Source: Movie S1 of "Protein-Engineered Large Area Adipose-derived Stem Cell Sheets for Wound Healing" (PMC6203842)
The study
The authors culture human adipose-derived stem cells on dishes coated with a conductive polymer (PEDOT) that warms when it absorbs near-infrared light, topped with a collagen layer. They use this photothermal surface to harvest the cells as sheets and test the sheets on skin wounds in diabetic mice.

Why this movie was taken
To follow the collagen layer lying between the polymer and the cells. The collagen is labelled with fluorescein isothiocyanate (FITC; green, brighter where labelled collagen is more concentrated) and imaged in side view by confocal microscopy (excitation 495 nm, emission 519 nm). Cells and polymer have no described label in this view. In the paper's related experiment the polymer is heated with an 808 nm laser and followed for up to 120 s; the movie itself does not state when the laser is on, and it is not certain that a cell sheet is present. No clock is printed and the frame interval is not given. Scale bar 50 µm.

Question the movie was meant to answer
How do the brightness, position and shape of the labelled collagen layer behave over the recording?

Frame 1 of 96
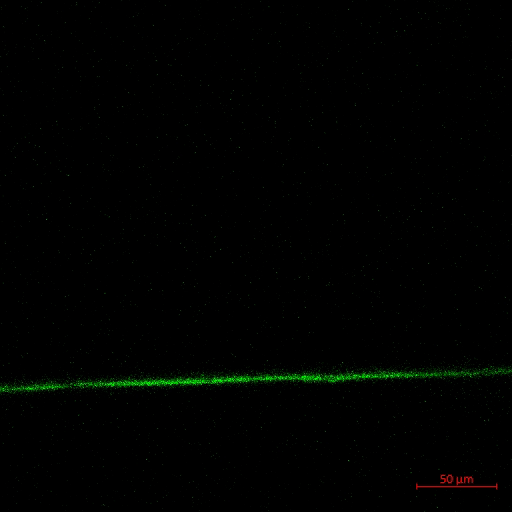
The system is a cell-culture surface built to release its cells on demand. Adipose-derived stem cells normally grip collagen through integrins, and here a collagen coat sits between them and the PEDOT polymer. PEDOT turns absorbed near-infrared light into heat. In other work, warming partly unfolds the triple helices inside collagen fibrils and softens them (PMC3823754), and collagen gels heated by light-absorbing particles let go of cells (PMC7023522). Heating from below could therefore weaken the coat or its hold on the polymer, freeing a sheet with its cell-cell junctions and matrix intact, without the proteases that would cut them. The recording tests whether the collagen stays put, thins, lifts or disperses.

At the start the collagen forms one continuous, nearly straight layer across about 315 µm, with no blister, as expected of an attached coat; one small step interrupts its line. FITC signal is strongest along the middle stretch and weaker toward both ends, with one short dim stretch about 40 µm from the end opposite the step, so labelled collagen is probably unevenly distributed, though uneven illumination could contribute. The layer is about 3 µm thick at half its peak brightness and about 7 µm with its faint margins, upper estimates because confocal side views blur depth. A faint fringe along one face may be loosely held fibrils or that same blur. The slight tilt probably reflects mounting. Cells and polymer are unlabelled, so a cell sheet cannot be confirmed, nor can the laser's state.

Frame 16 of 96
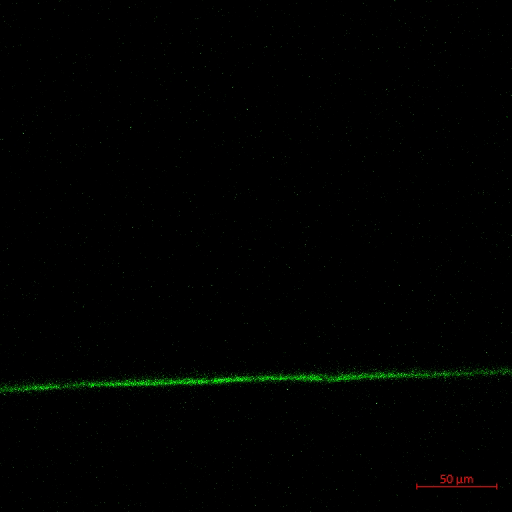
The collagen coat stays attached and essentially unchanged over these frames. It remains one continuous layer at the same position and tilt, within about 0.3 µm, with no measurable lifting, buckling or thinning. FITC signal holds within about 1% in the four distinct images here (the picture renews only every fifth frame), so there is no sign of collagen dissolving or shedding, or of photobleaching by the scanning itself. The fringe and the dim ends hold as steadily as the bright middle, so clipping of bright signal does not hide a decline.

The small step, a few micrometres high at most, lies within a bright patch beyond the middle stretch and looks somewhat crisper now. It is probably a local unevenness in the coat or the underlying polymer. Because it stays in place, the collagen is not visibly sliding along the surface either. A barely detectable haze lies off the coat's unfringed face near the end beyond the step, and it too does not change.

This stability fits a coat that is not yet heated, or one warmed too little to loosen its fibrils or its hold on PEDOT; the frames cannot separate these. The interval serves as a baseline for later change.

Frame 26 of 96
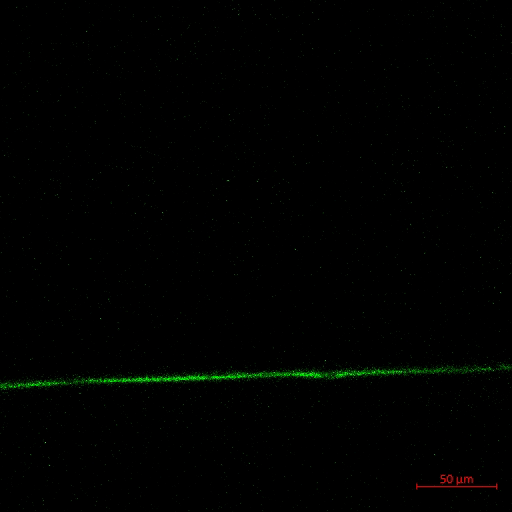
The collagen coat begins to shift as a whole and to lose its loose margin. The layer moves toward its fringed face, about 1 µm by frame 21 and 2.2 µm by frame 26. Both ends and the middle move by nearly the same amount, and the tilt is unchanged. Local peeling would bend or blister the coat, so this looks more like the whole support moving, perhaps because the polymer and dish are warming and expanding. Uniform lift-off from PEDOT is possible, but drift would look the same, and the unlabelled polymer gives no reference.

The fringe falls by more than 40% by frame 26 while the core keeps nearly all its brightness, so the layer narrows at half its peak from about 3.3 to 2.7 µm. Fading of the whole label would dim core and fringe together, and defocus would broaden the band. Loosely held collagen leaving or compacting against the core first would fit. The end beyond the step, now a shallow, dimmer dip, also loses about a quarter of its signal.

Fading starts only after a steady baseline and together with the movement. Bleaching by constant scanning should have begun at once, so something probably changed around frame 21; heating is the obvious candidate, but nothing in the frames reports the laser. Dispersal of collagen into the surroundings is not evident.

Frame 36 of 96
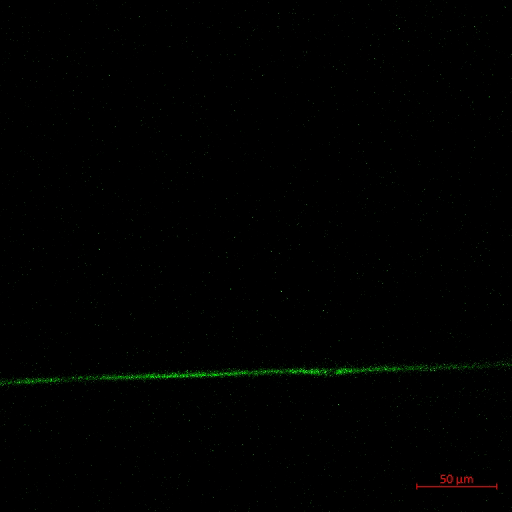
The collagen coat keeps shifting as one piece, about another 2 µm in the same direction, roughly 1 µm by frame 31 and the rest by frame 36. That makes about 4 µm since the baseline. Steady, same-direction movement points to a sustained process rather than jitter. The coat remains continuous and keeps its tilt, and its small dip stays at the same place along its length, so no edge is peeling and the collagen is not sliding.

FITC signal drops along the whole coat to about 60% of its starting level, with the middle stretch now grainier. The ends lose most, keeping roughly half, while the bright patch around the dip keeps about three quarters. Uniform bleaching would have preserved these ratios, so uneven loosening or loss of collagen becomes more likely, though uneven illumination could contribute.

A very faint band, parallel to the coat, strengthens about 18 µm off the face the coat moves away from, clearest near the end beyond the dip where a trace existed at baseline. It could be released label collecting at another surface, or an unlabelled surface or optical ghost coming into view. Its signal is tiny beside what the coat has lost.

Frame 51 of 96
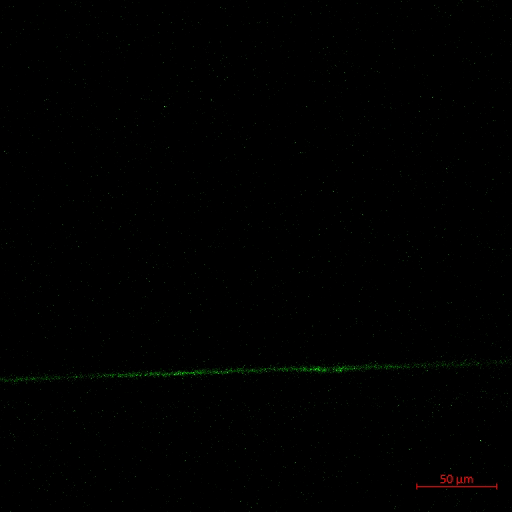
The collagen coat loses FITC signal along its whole length while remaining a continuous layer. The steepest loss comes between frames 36 and 41, and by frame 51 only about 28% of the starting signal remains, with both ends very faint and the middle thin and speckled. Labelled collagen may be loosening and leaving if PEDOT is warming it. Heat-dimmed FITC alone cannot explain so large a loss, because free fluorescein dims by only about 0.3–0.5% per degree (PMC13141772). Defocus is also unlikely, since the band narrows slightly further, to about 2.4 µm at half its own peak. Bleaching still could contribute. At this signal level, speckling need not mean broken fibrils.

The bright patch around the dip fades least and now outshines the middle stretch, which it matched at the start, so the loss is uneven.

The coat moves about 1.4 µm further in the same direction, more slowly than before, bringing the total to about 5.4 µm. It keeps its tilt, without blistering or a peeling edge. The faint parallel band now runs along most of the field and stays nearly in place, so the gap widens to about 21–22 µm. If the band is a real surface, the coat is separating from it rather than drifting with the whole sample.

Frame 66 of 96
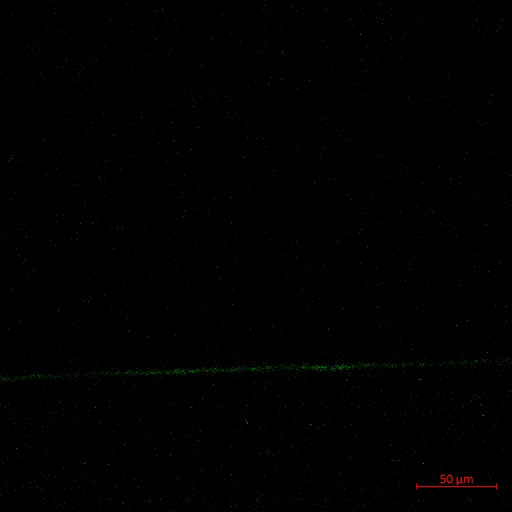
The collagen coat keeps losing FITC signal while it continues to creep. The signal falls from 28% of its starting level to 19% by frame 56, then more slowly to about 14% by frame 66, leaving a dim, speckled but still traceable layer with no clear gap. The two ends have lost most, keeping about a tenth, the middle about 15%, and the bright patch around the dip about a quarter, at nearly the same place. Uniform bleaching should have preserved these ratios, so this favours uneven loosening or loss of collagen, though uneven illumination could also contribute.

The coat advances about 1 µm more, to roughly 6.4 µm in total, somewhat less than over the preceding stretch, with its tilt kept and no blister or raised edge. Such slowing would fit a warmed support nearing a steady temperature, but also ordinary drift settling.

The parallel band behind the coat persists, now about 23–24 µm away, and specks on that side are nearly twice as dense as on the other. Individual specks change from image to image like detector noise, but their concentration in this zone does not. It may be collagen released from the coat, yet it holds only about 1% of the signal lost, so most of the missing label would have to be diluted or no longer fluorescent.

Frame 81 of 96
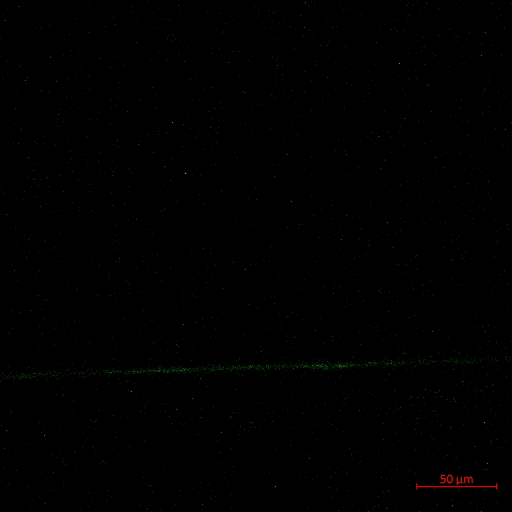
The collagen coat settles into a dim, slowly changing state: FITC signal slips only from about 14% to 12% of its starting level, and the layer can still be traced from end to end. Weak stretches at frames 71 and 76 fall at sites that were already weak: the short stretch near the end opposite the dip, dim since frame 1, and one beside the bright patch that has faded faster than the middle since about frame 36. Their exact depth varies between images with so little signal, so they are probably thin places rather than breaks. The brighter patch stays at the same place along the coat, so what remains is not sliding sideways.

Near-levelling after the earlier drop argues against rapid, ongoing dissolution. A collagen fraction that stays assembled could explain it, as could the tail of bleaching.

The coat still creeps about 1 µm in the same direction, roughly 7.4 µm in total, with its tilt kept, which fits gradual support movement or drift as well as residual warming. No edge peels. The parallel band remains faint and nearly fixed about 25 µm behind the coat, so their separation has grown since the band first strengthened.

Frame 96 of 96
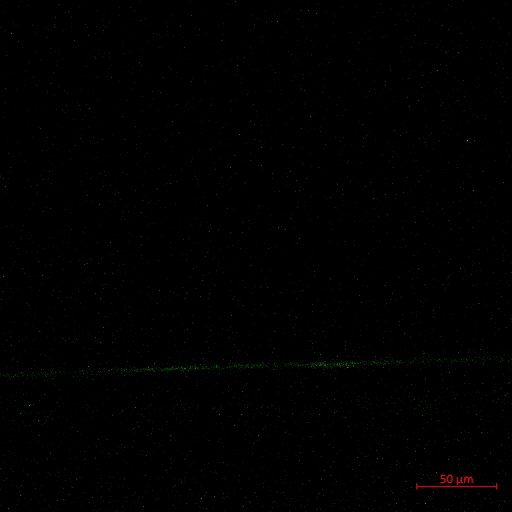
The collagen coat ends the recording dim but traceable from end to end, with FITC signal unchanged since frame 81 at about 11–12% of its starting level. Some labelled collagen therefore remains as a layer. Two short stretches look weakest at frame 96. The one near an end lies where the coat was already dim at frame 1; the one beside the persistent bright patch has repeatedly been weaker than its surroundings. Both are probably thin places made visible by low signal, and they cannot be called breaks.

The coat creeps a little less than 1 µm further, to about 8 µm overall, still nearly straight and at the same tilt. The faint parallel band remains about 25 µm behind it, a zone where signal stays above that on the other side. It could hold sparse released collagen, or be another surface or an optical ghost.

Overall, the coat loses its fringe, dims unevenly and shifts without visibly peeling or folding. The late start, the narrowing and the uneven loss fit collagen loosening and leaving better than steady bleaching, defocus or heat-dimmed FITC. But without laser timing, an unheated control or an identified polymer surface, the movie cannot prove it.

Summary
The collagen coat links adipose-derived stem cells to PEDOT: cells normally hold collagen through integrins, while PEDOT turns near-infrared light into heat. Other work shows that warming partly unfolds triple helices and softens fibrils (PMC3823754), and that collagen gels heated by light release cells (PMC7023522). Only FITC-collagen is visible here, so cell release cannot be judged. Times are frame numbers, because no clock or interval is given; the file holds 20 distinct images, each shown for five frames except the last.

From frames 1 to 16 the coat stays bright, continuous and still. From frame 21 it shifts perpendicular to its plane, about 2 µm by frame 26, 5.4 µm by frame 51 and 8 µm by frame 96, with its tilt nearly unchanged. Its faint fringe goes first, by frame 26, while the core stays bright. FITC signal then falls to about 60% by frame 36, 28% by frame 51 and 14% by frame 66, and levels off near 11–12%. A faint parallel band strengthens behind the moving coat from about frame 31 and stays nearly in place. Heat-loosened collagen leaving the coat could explain this, but the laser's state is not reported.

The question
The movie answers the descriptive question clearly for brightness and position, and partly for shape. Labelled collagen loses nearly 90% of its signal, mostly between frames 21 and 66. The coat moves as one piece by about 8 µm, without visible peeling, folding or blistering. Its band narrows from about 3.3 to 2.4 µm at half its own peak, partly before the core dims, so fading alone does not explain the narrowing. The weak stretches at frame 96 lie at places that were dim or fading faster earlier and are not proven breaks.

The cause is not proven, but some explanations weaken. Bleaching by constant scanning should have begun at frame 1, not after a flat baseline. Defocus should broaden the band. Free fluorescein dims only about 0.3–0.5% per degree (PMC13141772), far too little. Collagen loosening and loss remains the best fit, perhaps with some bleaching. A change of imaging settings cannot be excluded, and support movement, drift and lift-off remain unseparated without laser timing, an unheated control or a polymer reference.

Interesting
The collagen around the small dip keeps about a fifth of its signal, the middle stretch, equally bright at the start, about a tenth, and the ends slightly less. The difference grows mainly between frames 31 and 56. A thicker or better-anchored pocket might resist loosening, though uneven illumination is possible. Confidence is high in the pattern, low in the cause. Volume imaging with a bleaching control and a helix-sensitive probe would test it.

The FITC decline nearly stops while a layer remains. A stable collagen fraction may persist, perhaps as assembled fibrils; the tail of bleaching could also explain it. Confidence is high in the plateau, low in the cause. Cooling, to see whether signal recovers, and measuring collagen in the medium would help.

The gap between the coat and the faint parallel band widens from about 18 µm (frames 31 and 36) to about 25 µm (frame 71 onward). If the band is a real surface, the coat is lifting away from it rather than drifting with the sample. It could be released collagen collecting at a surface, another surface coming into view or an optical ghost, and it holds only about 1% of the signal lost. Confidence is high that the band exists, low in what it is. Reflection imaging of the polymer, with unlabelled-collagen and laser-off controls, would distinguish these.

